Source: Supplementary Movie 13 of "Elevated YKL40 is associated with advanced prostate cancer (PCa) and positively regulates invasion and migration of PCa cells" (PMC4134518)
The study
The authors lower YKL40 with siRNA or overexpress it in human prostate cancer lines (LNCaP and its castration-resistant, bone metastatic derivative C4-2B) and test migration, invasion and growth in soft agar.

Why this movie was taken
It is one of a pair (Movies 13 and 14) of the invasion assay in C4-2B cells, comparing scrambled control siRNA with YKL40 siRNA. By file order this is probably the scrambled control, but neither the caption nor the frames say so. Cells grew on a thin Matrigel coat in a 96-well plate, a scratch was made with a pin wound maker, and a second Matrigel layer (1 mg/ml) was added on top. Single panel, greyscale Incucyte time-lapse at 10×, no fluorescent marker described; the pale central band is the scratch. The paper does not explain the dark speckled areas on either side, probably a software overlay. Images every 2 h; printed clock from day 0 0:00 to day 2 0:00. A scale bar is printed, but its value is hard to read.

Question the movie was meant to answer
Do the cells enter the Matrigel-filled scratch over two days, and if so how far and in what manner?

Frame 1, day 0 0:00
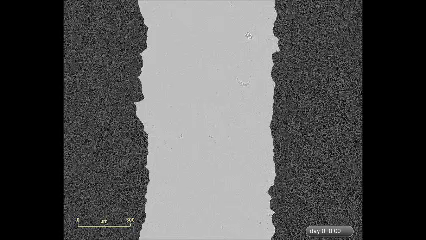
C4-2B cells, a castration-resistant, bone-metastatic prostate cancer line, form two facing populations on a thin Matrigel coat, separated by a strip the pin has cleared. The second Matrigel layer fills that strip, so cells with a newly freed edge have room to move but meet a laminin- and collagen IV-rich matrix. To enter, they would normally extend actin-driven protrusions, grip the matrix through integrins, pull themselves forward, and either cut the mesh with proteases or squeeze through it. YKL40 is a secreted, chitinase-like glycoprotein without chitinase activity; in other systems it binds matrix components and cell-surface receptors and promotes migration. The paired movies ask whether C4-2B cells need it to invade; this one is probably the scrambled control, with YKL40 intact.

At time zero invasion has not begun. Both fronts are jagged at roughly the scale of cells or small clusters, as expected where a pin tears cells away, and no protrusion or cell chain crosses into the gap. Two small textured patches inside it are probably detached cells or fragments left by the scratch. The speckled flanks, probably a software mask, hide cell shape and density, so for now the system is best read at its fronts.

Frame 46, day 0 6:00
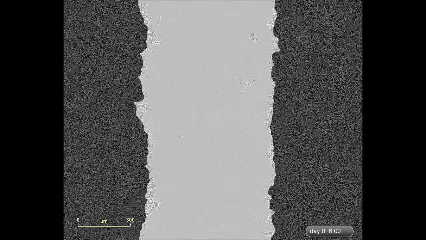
The C4-2B cells have begun to enter the Matrigel-filled gap from both sides, mostly still attached to the populations behind them. Cell texture lines parts of both edges by 2 h and builds to 6 h. It is uneven: the left population sends out two broader groups, with thin processes reaching roughly a tenth of the way across, while the right advances as a shallow fringe. The speckled border does not move, so it marks the original scratch edge, and cells beyond it are the invaders. Near the top of the left front, one elongated body already lies inward of the edge with little visible connection to it, probably a stretched cell or process at the start of leaving.

Such an early start points to spreading and motility more than division, as these cells probably need over a day to double. The thin processes are probably actin-based protrusions or elongated leading cells testing the matrix for grip; whether proteases are opening it cannot be seen. The two isolated patches shift slightly toward the nearer edge within the first hours, while a small particle elsewhere in the gap stays still, so they may hold living cells gaining a first grip. They seed no new colony, so invasion starts at the edges.

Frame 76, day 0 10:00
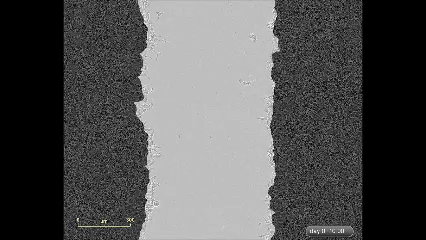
The C4-2B cells keep invading from both sides, but slowly, and the places that lead are changing. On the left, the upper group pushes its tip a little further, to roughly a seventh of the gap, and a new cluster of thin processes appears about midway along the front by 10 h. The lower left group gains no ground overall, and its pointed process gives way to a blunter outline. The right population, until now a shallow fringe, sends out two narrow projections that lengthen through 8 h to about a tenth of the gap: the main one near the middle of that front, and another at its lower end.

This pattern fits cells that extend, grip and sometimes withdraw, with advance where adhesion holds or the matrix yields; local differences in matrix or cell state could both contribute. Near the top of the left front, the elongated body has become a compact patch that still looks separate from the edge, perhaps a cell invading singly, though a faint connection could be missed. Most invaders still stay close to the front, and the centre remains empty.

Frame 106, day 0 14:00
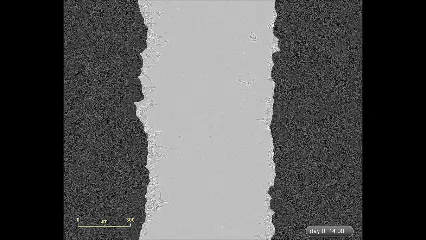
The left C4-2B population now invades along much of its front, while the right gains hardly any area. The lower left group, which had gone blunt by 10 h, pushes out a pointed process again by 12 h and holds it to 14 h, reaching about a sixth of the gap, so its earlier pause was reversible. The midway cluster broadens and lengthens to a similar distance, and the upper group gains only slightly. Many thin, mostly inward-pointing processes now fill the spaces between these groups, which fits cells polarising toward free matrix and pulling on it behind leading protrusions, though traction cannot be seen.

On the right, the main projection looks shorter at 12 h and is back to its former length at 14 h, giving no net advance; probably its grip there is unstable. The process at the lower end of that front behaves differently: it lengthens by 12 h to about a seventh of the gap and holds there, so this side is not wholly stalled. The small patch near the top of the left front now has cell texture between it and the edge, weakening my single-cell reading. The isolated patches still seed no colony.

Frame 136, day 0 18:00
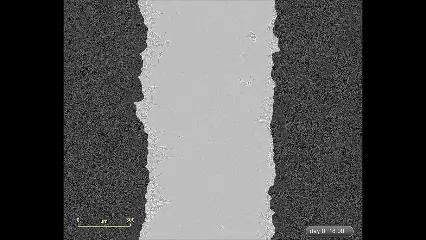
The left C4-2B population is reinforcing its leading groups as well as extending them. The lower group's pointed process and the midway cluster each gain a little ground, reaching about a fifth of the gap, while cell texture thickens behind them. This fits follower cells moving up behind leaders, perhaps through matrix the leaders have loosened or aligned, though neither individual cells nor matrix changes can be resolved. The upper group's tip barely advances, but a process just below it, short at 16 h, swings obliquely inward and is longer by 18 h, as expected of a neighbouring cell polarising into free matrix.

On the right, the main projection shortens at 16 h and returns by 18 h with a broader, more textured base. This front still gains little distance, but more cells are probably gathering there, which may steady the next advance. At its lower end the former thin process keeps its reach while texture builds around it, so followers seem to collect there too. The isolated patches shift in shape without spreading, and the centre stays empty.

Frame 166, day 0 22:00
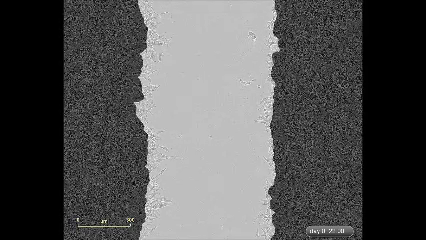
The C4-2B cells now put most of their forward gain into one place, the midway cluster on the left. A single thin process there extends steadily, from about a fifth of the gap at 18 h to a quarter at 20 h and just over a quarter by 22 h, ahead of sparse cell texture. It is probably a leading cell stretched behind a stable protrusion, whose adhesions hold between frames. The lower and upper groups keep almost the same reach, so the lead has shifted again; the process below the upper group also loses its slender shape.

On the right, the main projection gains no length, but cell texture fills in above it, supporting the idea that cells gather there. A small patch appears just off this front by 20 h and lies farther inward by 22 h. This is probably a cell that has left its neighbours and is migrating alone, although drifting debris or an unseen thin connection remains possible. Invasion may therefore be mostly collective, with occasional single cells.

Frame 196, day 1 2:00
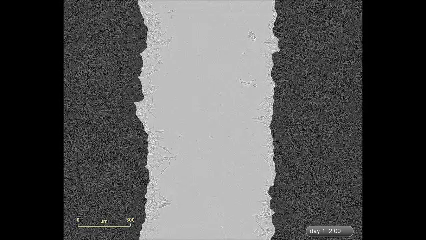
The C4-2B cells on the left trade reach for breadth, while one of their number leaves the front. The midway cluster's thin leading process draws back by day 1 0:00, and the cluster now ends at a little under a quarter of the gap, with several oblique processes converging near its tip. This corrects my suggestion that the leader's adhesions were stable: its far contacts probably released, while neighbouring cells extended alongside it. Contractile pulling or a thin process dropping out of view could also explain the loss. The lower group gains nothing. Near the top of this front, the small patch is clear of the edge by 0:00 and lies farther inward at 2:00, so it is probably a single cell now migrating on its own.

On the right, the main projection lengthens slightly, to about a seventh of the gap, and cell texture also fills the lower end of that front. A sharp new process, about a tenth of the gap long, points out just below the level of the upper isolated patch. The small detached patch moves farther inward until it lies against the lower isolated patch. Because that patch stays roughly in place, active migration now looks likelier than bulk drift, though loose debris is not excluded.

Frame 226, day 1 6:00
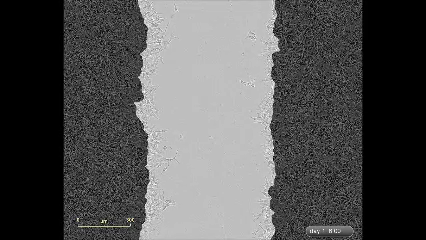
The left C4-2B population resumes outward invasion, both as attached groups and through a single cell. In the lower group, the pointed tip becomes a rounded, outlined body at day 1 4:00, then a pointed process again by 6:00 that reaches a little over a fifth of the gap, slightly beyond its earlier limit. A leader probably released its front grip and re-extended; mitotic rounding is possible, but no daughter cells can be resolved. The midway cluster regains about a quarter of the gap, its tip now forked, as if one leading cell, or two in contact, were probing more than one path.

Near the top of this front, the detached body keeps moving inward, to about a quarter of the gap, and elongates, with clear matrix between it and the edge. Its steady path since 0:00, roughly 10 µm per hour if the bar reads 300 µm, and its changing shape fit a migrating cell better than debris. A thin oblique strand below it belongs to the upper group's margin, probably a stretched cell.

The right population fills in behind its main projection without gaining length, but the newer process above it lengthens toward the upper isolated patch. The small body and the lower isolated patch stay together and hardly move.

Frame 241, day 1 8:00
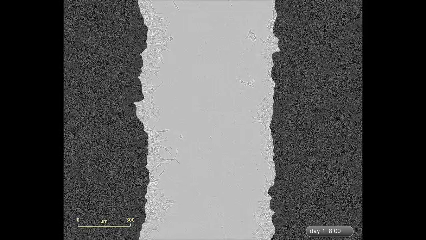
The C4-2B cells gain little new distance in these two hours; they mostly fill the ground already taken and reshape their leading ends. At the midway cluster on the left, the forked tip resolves into a long, nearly straight lower process and a more compact upper end, with reach still about a quarter of the gap. One branch probably kept its grip while the other shortened, though two neighbouring cells could look the same. The lower group's pointed process again becomes blunt, while cell texture stays dense behind it, so followers hold the space even when a leader shortens.

The single cell near the top of the left front stretches into a thin spindle and turns to travel along the gap rather than across it. The oblique strand below it is no longer distinct, and the upper group looks fuller, with a compact body at its edge.

On the right, cells thicken the main projection, especially just above its tip, without lengthening it, and the process facing the upper isolated patch now ends close to it. The two touching patches change outline but stay put.

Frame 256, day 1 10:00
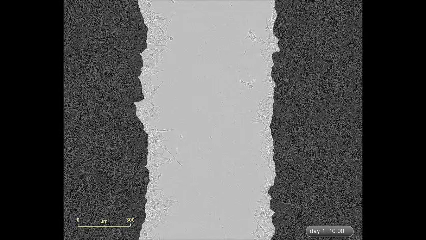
The C4-2B cells at the left front advance modestly again by changing which protrusions carry the lead. In the midway cluster, the near-horizontal process disappears, and an oblique process now lines up with the leading tip, just over a quarter of the way across. The tip's grip probably held while the cell body behind it swung round, or a neighbouring cell extended past a withdrawing one. This weakens my view that one fork branch simply kept its grip.

At the upper margin of this cluster, a straight process lengthens from about a sixth to a fifth of the gap, as expected of a cell polarising into open matrix. The lower group's blunt end pushes out again to about a quarter, slightly past its earlier limit, so its setbacks remain temporary. The single cell near the top of the front is passing out of view.

On the right, the main projection's end looks thinner but gains no length. Cells above it now reach the edge of the upper isolated patch, so that patch is being met by the front rather than moving to it. Edge-led invasion still dominates.

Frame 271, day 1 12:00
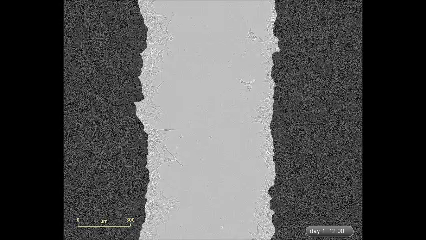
The C4-2B cells now show what looks like a cell body following its own protrusion. At the upper margin of the left midway cluster, the straight process gains a dense thickening along its length. Its tip moves slightly farther, while its rear part becomes harder to trace. A spindle-shaped cell has probably kept its front grip and begun drawing its body forward by actomyosin contraction, although a focus change could also make it look thicker.

The oblique process below becomes more continuous and ends marginally deeper, still just over a quarter of the way across. That fits a tip whose adhesions have held since 10:00. The lower group gains density more than reach, and the upper group also fills in, so followers keep occupying ground already taken.

The right main projection does not clearly advance. Above it, a short strand of cell texture runs from the front to the upper isolated patch, so the patch's cells and the front are probably in contact, or separated by too little to resolve. Both isolated patches become more angular but stay in place, suggesting living cells that reshape without invading; the centre remains empty.

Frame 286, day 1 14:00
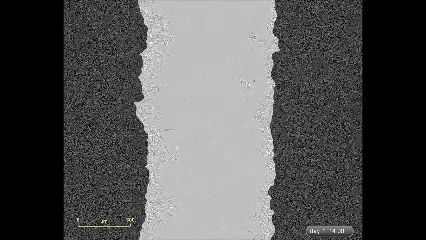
The C4-2B cells mostly rearrange behind their leading tips in these two hours, and the left front gains almost no distance. At the upper margin of the midway cluster, the straight process keeps its dense thickening, slightly fainter, with no advance of its tip. If this is a cell body following its protrusion, it has paused behind a front grip that still holds.

The oblique process below becomes less continuous but still ends just over a quarter of the way across. A compact body now lies behind its tip, with a short process beside it. A leader has probably shortened while a neighbour probes a different direction. The upper group's edge keeps the compact, outlined body first seen at 8:00, so a rounded cell has probably stayed there for at least six hours without being seen to spread or divide.

On the right, the main projection gains no length, but a thin oblique process appears to extend from the front below it, hinting at broader engagement. Cell texture still bridges the front and the upper isolated patch. Neither isolated patch moves off.

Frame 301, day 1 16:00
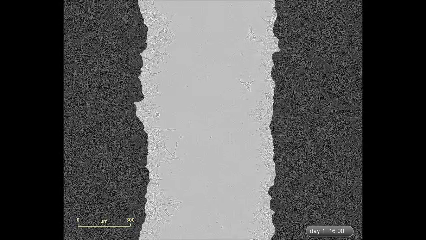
The C4-2B cells hand the lead to a different group again, so invasion continues even though the most advanced protrusions do not last. In the left midway cluster, the oblique process shortens and the reach falls to just under a quarter of the gap, leaving a V of thin processes around its former base. The far contacts probably released, so the grip I thought had held since 10:00 was only temporary. The straight process above loses its dense thickening while its tip stays in place, which weakens my reading that a cell body was following its protrusion. The lower group meanwhile ends in a point just over a quarter of the way across, with dense cell texture behind it.

The upper group loses its compact body and ends in a small point slightly farther in, which fits a rounded cell spreading again, although a focus change is possible.

On the right, the main projection lengthens to a little under a fifth, probably because the gathered cells now support an advance. The oblique process below it cannot be clearly traced, weakening the hint of broader engagement. The upper isolated patch sends up a pointed end but, like the lower one, stays in place.

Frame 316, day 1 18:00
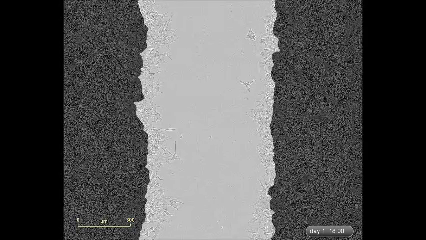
The C4-2B cells on the right now thicken much of their front instead of relying on one projection. Cell texture becomes denser at the main projection and reaches farther inward below it, while the tip holds at a little under a fifth of the gap. Gathered cells are probably spreading into the matrix side by side. This revives the hint of broader engagement that I weakened last time, though as a broad fringe rather than a single process.

On the left, the midway cluster reorients without gaining reach. One arm of its V becomes a sharp, straight process running almost parallel to the front, so a leader there is probably elongating sideways, perhaps along a matrix fibre or toward a neighbour. The straight process above it becomes more distinct but hardly lengthens. The lower group keeps its reach, with a more outlined body near its tip.

The isolated patches reshape slightly, the upper one becoming more compact, without moving off.

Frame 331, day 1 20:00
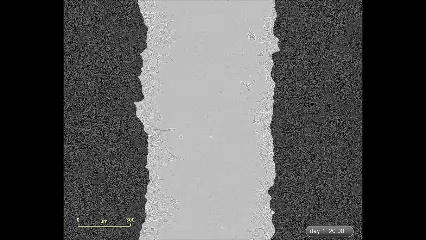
The C4-2B cells in the left midway cluster drop their sideways extension and again favour the inward path. The sharp process that ran almost parallel to the front is gone, while the oblique arm of the V is now longer and more continuous, ending just over a quarter of the way across. The leader probably withdrew one protrusion and kept the other, or a neighbour extended past it. My idea of elongation along a fibre or toward a neighbour therefore loses support: that process left no lasting path.

The straight process above keeps its length and position, so its grip has probably held; its reversed contrast may be only a focus change. The lower group swaps its outlined body for several thin processes without gaining reach, as if more than one cell were probing.

On the right, cells thicken the main projection and the fringe just below it, supporting side-by-side filling, but the tip hardly advances. The lower isolated patch loses its branched outline without moving away, and the centre stays empty.

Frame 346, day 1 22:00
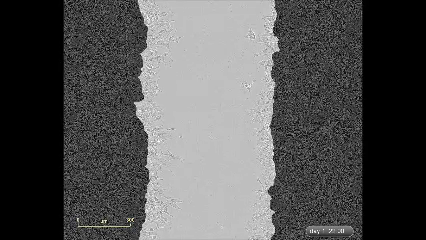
The C4-2B cells on the left now invade on a more even front, because the upper group, long the slowest to gain ground, pushes small processes inward to about a quarter of the gap. That nearly matches the midway and lower groups, which keep their reach at just over a quarter. Followers gathered there have probably given rise to new leaders, rather than one cell making a long advance.

In the midway cluster, the straight process becomes fainter along its length while its tip stays almost in place, and the oblique one breaks into shorter segments. Their front contacts may still hold as the cells thin or change focus, so I cannot tell whether they have withdrawn.

On the right, the main projection loses the compact outline near its tip and its texture looks looser, without net advance; cells there are probably respreading. The lower isolated patch becomes more compact, as a cell drawing in its processes would, and still does not move off.

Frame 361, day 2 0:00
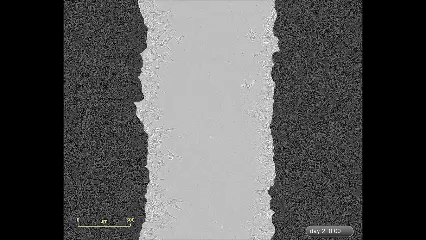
The C4-2B cells end the two days still reshaping their leading ends, with little new distance. In the left midway cluster, the segmented oblique process gives way to a compact, outlined body just behind a tip still a little over a quarter of the way across. A leader has probably shortened toward its front contacts, though rounding or a neighbour moving up could look the same. The straight process above fades further but keeps its tip, so its grip probably persists. The upper group draws out a clearer oblique process, reinforcing its late catch-up. Both isolated patches respread without moving off; the upper one now lies against the advancing right margin.

On the right, the main projection and the broad group at the lower end of that front both hold at about a fifth. Overall, these cells invade slowly, mostly as attached groups with changing leaders and a rare single cell. The empty strip has narrowed by about a third, so roughly 70% of its starting width is still open. How much of this depends on YKL40 needs comparison with the paired condition.

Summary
C4-2B cells invade Matrigel by extending protrusions from a freed edge, gripping the matrix and moving forward while mostly attached to the cells behind. At 0:00 on day 0 the gap held only two small isolated patches. By 6:00 cells had entered from both sides, the left population with broader groups and thin processes, the right as a shallow fringe. By 18:00 the left groups reached about a fifth of the gap, with cells thickening behind them, probably followers. From then on, leading processes repeatedly extended, shortened and were replaced. The midway left cluster led at 22:00, drew back by day 1 0:00 and later recovered; the lower left group led at day 1 16:00. One cell left the left front by day 1 0:00 and migrated alone, to about a quarter of the gap, until it passed out of view about ten hours later. On the right, cells reached the upper isolated patch by day 1 10:00, and the main projection a little under a fifth by day 1 16:00. By day 2 0:00 the deepest left tips were just over a quarter across, the right about a fifth, and the centre was empty. Integrin grip, contraction and matrix cutting are inferred from general knowledge, not seen here.

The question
Yes, the cells enter the Matrigel-filled scratch, but they do not close it. The empty strip narrows by about a third in two days. The deepest tips cover just over a quarter of the gap from the left and about a fifth from the right, and most of each front lies behind them. If the bar reads 300 µm, which fits the field height published for this kind of imager (PMC4506581), the gap is about 750 µm wide and the left maximum is roughly 200 µm. Entry and extent are answered clearly. Manner is answered partly: it is mainly collective, with one clear candidate for single-cell invasion, but individual cells within the groups, protease use and division cannot be resolved. In the paired movie the empty strip narrows by a similar share, a little under a third, from edges that already hold cells at its first image. With one field each and neither condition labelled, these two movies show no large difference and cannot settle whether YKL40 matters.

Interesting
First, deep leading tips seldom last: the midway cluster hovered between a quarter and three tenths of the gap from day 0 20:00 onward. Adhesions may fail beyond the reach of follower support, or stiffness, nutrients or matrix may limit advance. In breast cancer models, leaders that run low on energy are replaced by followers (PMC11476628), which could also give this relay. The turnover is fairly certain, the cause is not. Sparse actin and nuclear labels, with integrin, protease or metabolic inhibition, would separate these.

Second, the left side advanced early and the right late. By day 0 14:00 the left cells had covered nearly three times as much of the gap as the right, yet over the second day the right gained slightly more than the left. Cell density behind the edge, edge damage or local Matrigel thickness could set this delay. I am confident of the asymmetry in this well only; replicate wells with nuclear counts behind each edge would test it.

Third, the two isolated patches shifted slightly toward the nearer edge in the first hours, then reshaped and spread for two days without moving off or founding colonies, although a small body joined the lower one and the front grew up to the upper one. They may be living cells that need neighbours, or secreted cues concentrated at the edge, to invade. That is tentative, since debris is not excluded, although debris would not be expected to spread. Viability dye, single cells seeded in the gap, and conditioned medium or added YKL40 would test it.

